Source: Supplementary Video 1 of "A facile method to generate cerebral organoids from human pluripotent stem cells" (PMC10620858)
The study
The authors grow cerebral organoids, three-dimensional neural tissue, from human pluripotent stem cells (one embryonic line, H9, and two induced lines, ChiPSC6b and SIGi001-A), without Matrigel embedding. They examine the cell types, the organisation and the electrical function of the organoids.

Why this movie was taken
It is part of the functional tests. A whole living organoid is loaded with the calcium dye Fluo-4 AM (green, brighter when calcium inside cells rises), placed on a poly-L-lysine coated plate in modified Krebs-Ringer solution and filmed with an inverted fluorescence microscope. A high-potassium solution (140 mM KCl replacing NaCl), used to depolarise cells, is added by continuous perfusion. The moment of addition is not marked in the frames shown. There is one panel. The methods give acquisition at 3 Hz, but the movie has no printed clock and its playback interval is not stated. The cell line and organoid age for this movie are not stated, nor is the scale.

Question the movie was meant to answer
Does the calcium signal in the organoid's cells change when potassium chloride is applied, and if so, where and how?

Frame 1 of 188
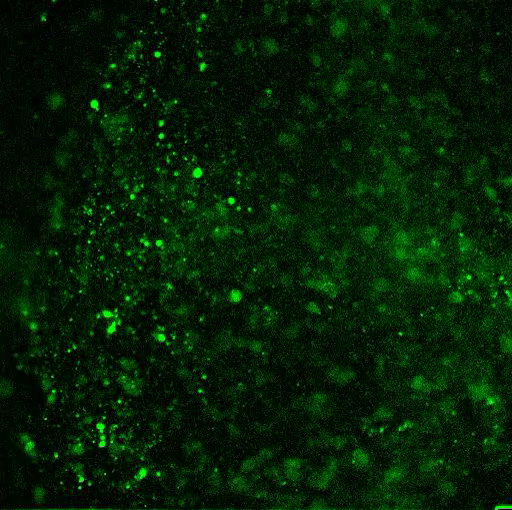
The organoid is a living ball of human neural tissue in which progenitors, maturing neurons and possibly glia are packed together, and its cells appear to be near resting calcium in this first frame. Most soma-sized bodies across the interior glow only faintly with Fluo-4, as expected when pumps and exchangers hold cytosolic calcium near 100 nM, the usual resting level in neurons. Fluo-4 AM enters cells as an ester and is trapped once esterases cleave it, so brightness reflects dye loading as well as calcium.

The much brighter, compact spots gather toward one margin of the tissue, beside a darker area that is probably outside the organoid. Many are smaller than the cell bodies, so they are probably dye caught in organelles, fragments or dying cells rather than active neurons; a single frame cannot separate these from cells with high calcium.

The experiment tests excitability. Raising potassium to 140 mM brings the potassium equilibrium potential close to 0 mV, so the membrane depolarises without any synaptic input. Cells with voltage-gated calcium channels should then admit calcium and brighten, whereas immature cells lacking them should respond weakly. Nothing here yet shows a response, so this frame serves as the provisional baseline.

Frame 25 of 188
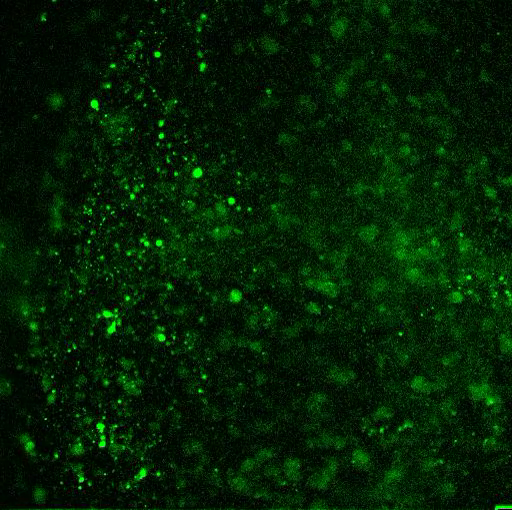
The organoid's cells held their calcium nearly steady over this interval, with no shared depolarisation response. The faint cell bodies in the interior keep the same Fluo-4 brightness to within about 1%, and the margin as a whole gains no more than 1–2%. Influx and leak are therefore probably balanced by extrusion and uptake into stores, which makes this a usable baseline. Either high potassium has not yet reached most of these cells, or they have not responded to it.

No cell shows a clear spontaneous transient or joins a synchronous network burst. That does not make the tissue silent: single action potentials in weakly loaded cells could be lost in the noise, and many neurons in young organoids fire only rarely.

The brightest compact spots near the margin stay constant in place and intensity, which favours trapped dye or damaged cells with persistently high calcium over active neurons. One small body at the outermost edge behaves differently: it climbs smoothly by about a quarter. It lies where perfused solution would arrive first, but a single riser could also be a leaky, dying cell.

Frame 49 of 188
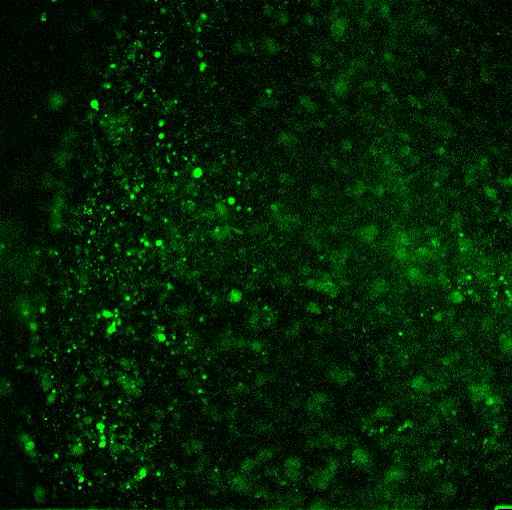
The organoid's outer margin begins to raise its calcium in this interval, while most interior cells stay at baseline. Averaged over the tissue just inside the edge, Fluo-4 ends about 7% above its starting level, and the small edge body that was already climbing reaches about twice its first brightness. Tissue deeper in has gained only 2–3%, and interior cell bodies less than 1%. The gain is small, but its position at the surface is where potassium from the bath should act first.

One small cell body in the interior, below the brighter cell cluster, does something different. It jumps within about three frames, roughly a second if each frame is one 3 Hz acquisition, and stays about half again as bright, while its neighbours do not change. So abrupt an onset, with the cell holding its position, fits calcium entry or store release better than a drift into focus. Because it lies deep and alone, it looks more like a spontaneous or injury-related event than the leading edge of the potassium response.

The brightest compact spots near the margin remain unchanged, still consistent with trapped dye or damaged cells.

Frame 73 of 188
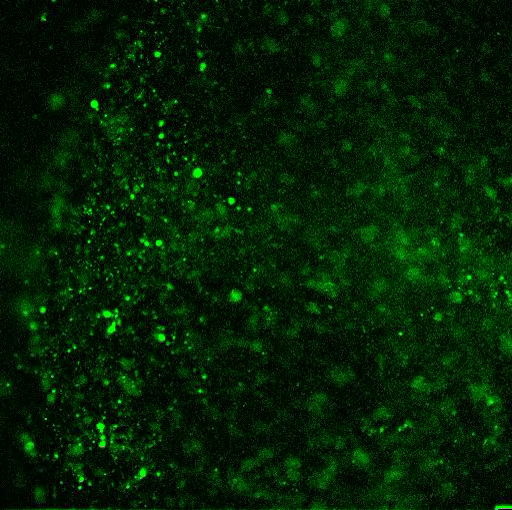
The organoid's marginal zone is now clearly raising its calcium, and the rise is steepest at the surface. Tissue just inside the edge goes from about 7% to about 19% above its starting Fluo-4 level, while tissue several cell bodies deeper gains only about 5% and interior cell bodies stay level. The gain appears both in blurred cell bodies along the rim and in many small puncta and short segments between the spots, so it is not confined to one compartment.

A steady gradient from edge to interior is what inward diffusion of potassium would produce: surface membranes depolarise first and open their voltage-gated calcium channels, and deeper cells follow as the concentration reaches threshold. The brightest spots keep their intensity and interior cell bodies their contrast, so a general focus change or brighter illumination does not explain it. Direct proof that potassium is the cause is lacking, since its addition is unmarked.

The isolated interior cell climbs further, to nearly twice its original brightness, and then levels off. Its neighbours still do not follow, so its calcium remains a local, lasting elevation.

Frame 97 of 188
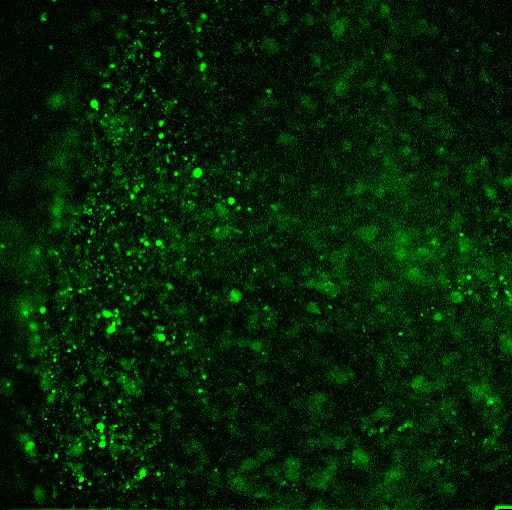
The calcium rise in the organoid's margin accelerates and moves inward. Tissue just inside the edge doubles its gain, to nearly 40% above the starting Fluo-4 level, and the outermost zones are now brightening at close to their fastest rate. The rise is also detectable in tissue around ten cell-body diameters deeper, which has gained about 5%. Interior cell bodies still hold at baseline.

The brightening tissue includes blurred cell bodies along the rim, new puncta and a short bright process near the edge, just above the largest spot cluster. An isolated body beyond the edge, almost invisible at first, has also lit up. Rim cells, processes and stray cells rising together suggest a stimulus arriving from the bath rather than activity passing through a synaptic network, which would not be expected to recruit a detached body.

The slow ramp probably reflects how potassium builds up locally. Voltage-gated channels respond within milliseconds, so each site's calcium should follow the gradual depolarisation as perfused solution is exchanged and diffuses in. The brightest compact spots remain constant, still favouring trapped dye, saturation or damaged cells.

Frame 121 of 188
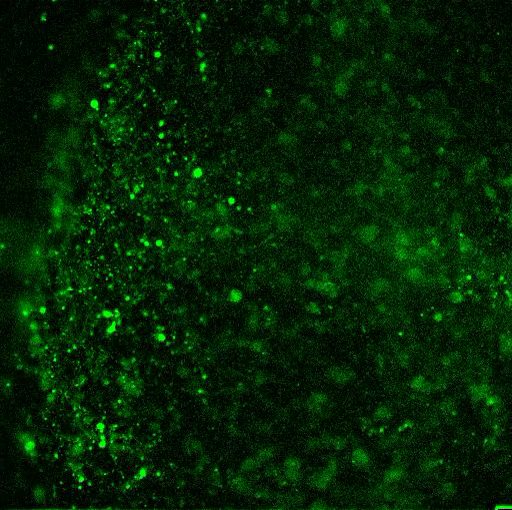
The organoid's margin keeps raising its calcium, and the response now extends well inside the edge. Tissue just inside the rim reaches about 60% above its starting Fluo-4 level, the next zone 15–20%, and tissue about ten cell-body diameters farther in 6–10%. The blurred rim cells start to level off while deeper zones go on climbing, so the site of fastest change is shifting inward. Interior cell bodies still do not rise together.

Timing fits arrival by diffusion. Brain interstitial space slows small ions, with a typical tortuosity near 1.6 [PMC10410222], so potassium would need several seconds to cover about 100 µm. A front that takes tens of frames to cross a few cell layers is therefore plausible for potassium, and far too slow for action potentials. Calcium waves relayed between glia could also be slow, so the pattern does not identify the cells.

Most of the gain is in puncta and fine segments among spots that do not change. Many small structures brighten while almost none dim, whereas a focus shift should blur some as it sharpens others.

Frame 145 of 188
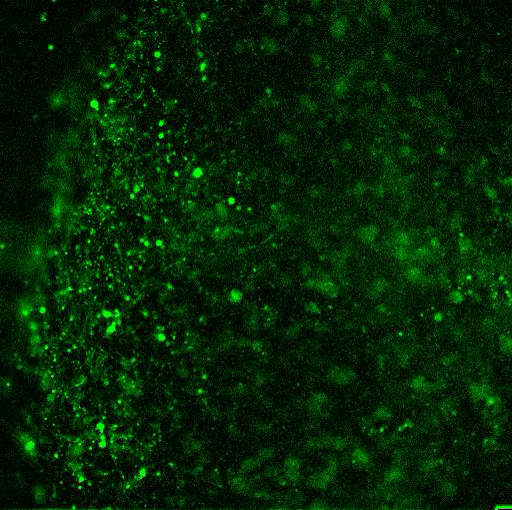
Thin processes, probably neurites, now stand out as the calcium rise fills in the organoid's marginal zone. Fine lines and rows of puncta emerge between the spots, and a few processes just inward of them become clearer. The outer zone ends about 70% above its starting Fluo-4 level and the next zone about 25%, while interior cell bodies stay level.

The blurred cell bodies at the rim have nearly stopped rising. Influx there is probably now matched by extrusion, store uptake and partial channel inactivation, while deeper tissue is still responding to a growing depolarisation.

Neurites have a large membrane area for their volume, so calcium entering through voltage-gated channels should raise their concentration sooner than in a soma. Glial processes are an alternative, because Fluo-4 AM loads glia preferentially in brain slices [PMC11727817].

The small bright spots fall into two groups. The ones that were bright from the start do not change and may be trapped dye or damaged cells. Many that appear later rise gradually, so some could be varicosities or cross-sections of processes.

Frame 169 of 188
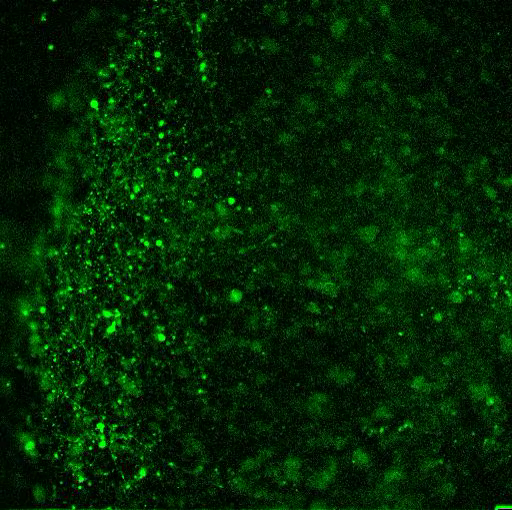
The organoid's calcium response has reached a plateau at the surface while it continues to build farther in. Rim cells end slightly fainter, the zone just inside them holds at roughly 70% above its starting Fluo-4 level, and the zone several cell bodies deeper climbs from about 25% to 34%. Even farther inward, tissue gains a few percent more. Interior cell bodies remain level.

This staggered sequence, with the edge declining as deeper tissue rises, is what a front entering from the perfused surface should leave behind. Rim cells, probably depolarised longest, would be first to inactivate their calcium channels and to let pumps and stores catch up. Bleaching is a weak explanation for their dimming, since neighbouring bright spots and interior cell bodies hold their intensity, but a little tissue movement at the out-of-focus rim remains possible.

Processes in the margin, probably neurites or glial processes, form a denser mesh, including around the lower spot cluster. Their sustained signal suggests continuing calcium entry: during potassium depolarisation L-type, N- and P/Q-type channels and NMDA receptors all contribute to a lasting elevation [PMC7711227].

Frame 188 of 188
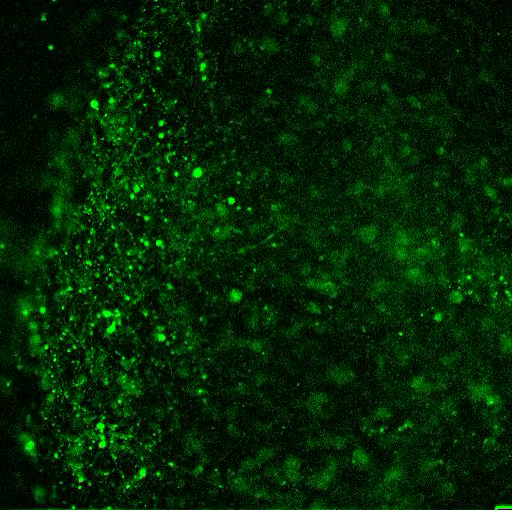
The organoid ends the recording with its margin still high in calcium and its interior largely unchanged. Cells at the rim fall a little further, having lost about a quarter of their gain. The zone just inside stays about two thirds above its starting Fluo-4 level, and tissue farther inward is still inching upward. A few processes just inward of the spot-rich zone are at their clearest. Interior haze brightens briefly and falls back, so it is flicker rather than calcium entry.

The missing interior somatic rise is informative because Fluo-4 binds calcium with a dissociation constant near 345 nM [PMC11727817]. Healthy, dye-loaded cells near rest should therefore have ample room to brighten if their voltage-gated channels opened widely. The brightest compact spots may already be near dye or display saturation, which could hide an increase there.

These frames therefore support a strong, sustained calcium rise limited to the marginal zone. They do not show that the interior is inexcitable: the front was still advancing when the movie stopped, so potassium may not have reached those cells at a sufficient concentration, or most may be progenitors, glia or immature neurons with few calcium channels.

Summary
Depolarised neurons should admit calcium through voltage-gated channels, brightening Fluo-4 until extrusion, stores and channel inactivation limit the rise. Here the organoid's marginal zone brightened strongly, from the edge inward, while its interior did not.

Through frame 25 the tissue was near baseline, apart from one climbing edge body. By frame 49 the zone just inside the edge was up about 7%, and an isolated interior cell had jumped. That zone reached about 19% at frame 73, 39% at frame 97 and 61% at frame 121, then levelled near 70%. Several cell bodies deeper the rise began later and reached about 37% by frame 188, still climbing. Rim cells peaked near frame 153 and then lost about a quarter of their gain. Interior somata stayed level, with a median change within about 1%.

Bright spots and interior somata kept their brightness and place, and over half the margin brightened while about 1% dimmed, so a focus shift or illumination change is unlikely. If each frame is one 3 Hz acquisition, the movie spans about 63 s, with most of the marginal gain about 24–52 s in.

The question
Yes, the calcium signal changes in the marginal zone; attributing it to potassium rests on inference. The rise includes blurred rim cell bodies, puncta and fine processes. It crosses 5% near frame 41 just inside the edge, frame 70 several cell bodies deeper and frame 93–103 deeper still. The increase is gradual and sustained, with no synchronous flash. Interior somata show no shared rise.

A stimulus entering by diffusion from the perfused surface would produce this order. However, the addition time is unmarked and no vehicle control or washout is shown. Scattered light from the bright margin may also inflate the weakest deep gains. The movie therefore supports an inward-moving regional response without proving that potassium caused it, or that the interior is inexcitable.

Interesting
First, the response travels inward over tens of frames and the rim declines while deeper tissue still rises. Diffusing potassium with local channel inactivation would explain this, as might a slow glial wave; Fluo-4 AM loads glia preferentially in brain slices [PMC11727817]. I am confident of the order, but not of its cause. Marked addition with a perfusion tracer, calcium-channel blockers or calcium-free solution, and cell-type labels would separate these.

Second, one interior cell jumps within about three frames near frame 38, then climbs to about twice its starting brightness and stays there, far ahead of the front. Its abrupt onset favours a real calcium event over drift, but spontaneous entry and injury are equally possible. Faster volumetric imaging with a viability dye would help.

Third, some puncta lie in rows, and the upper row gains new members and looks more continuous by frame 188. They may be varicosities along neurites, or beading; in young mouse neurons, dendritic beads caused by excitotoxic activity keep persistently high calcium [PMC12502544]. The rows are visible, but their identity is a guess. Washout, then staining for axonal and presynaptic markers, would test this.

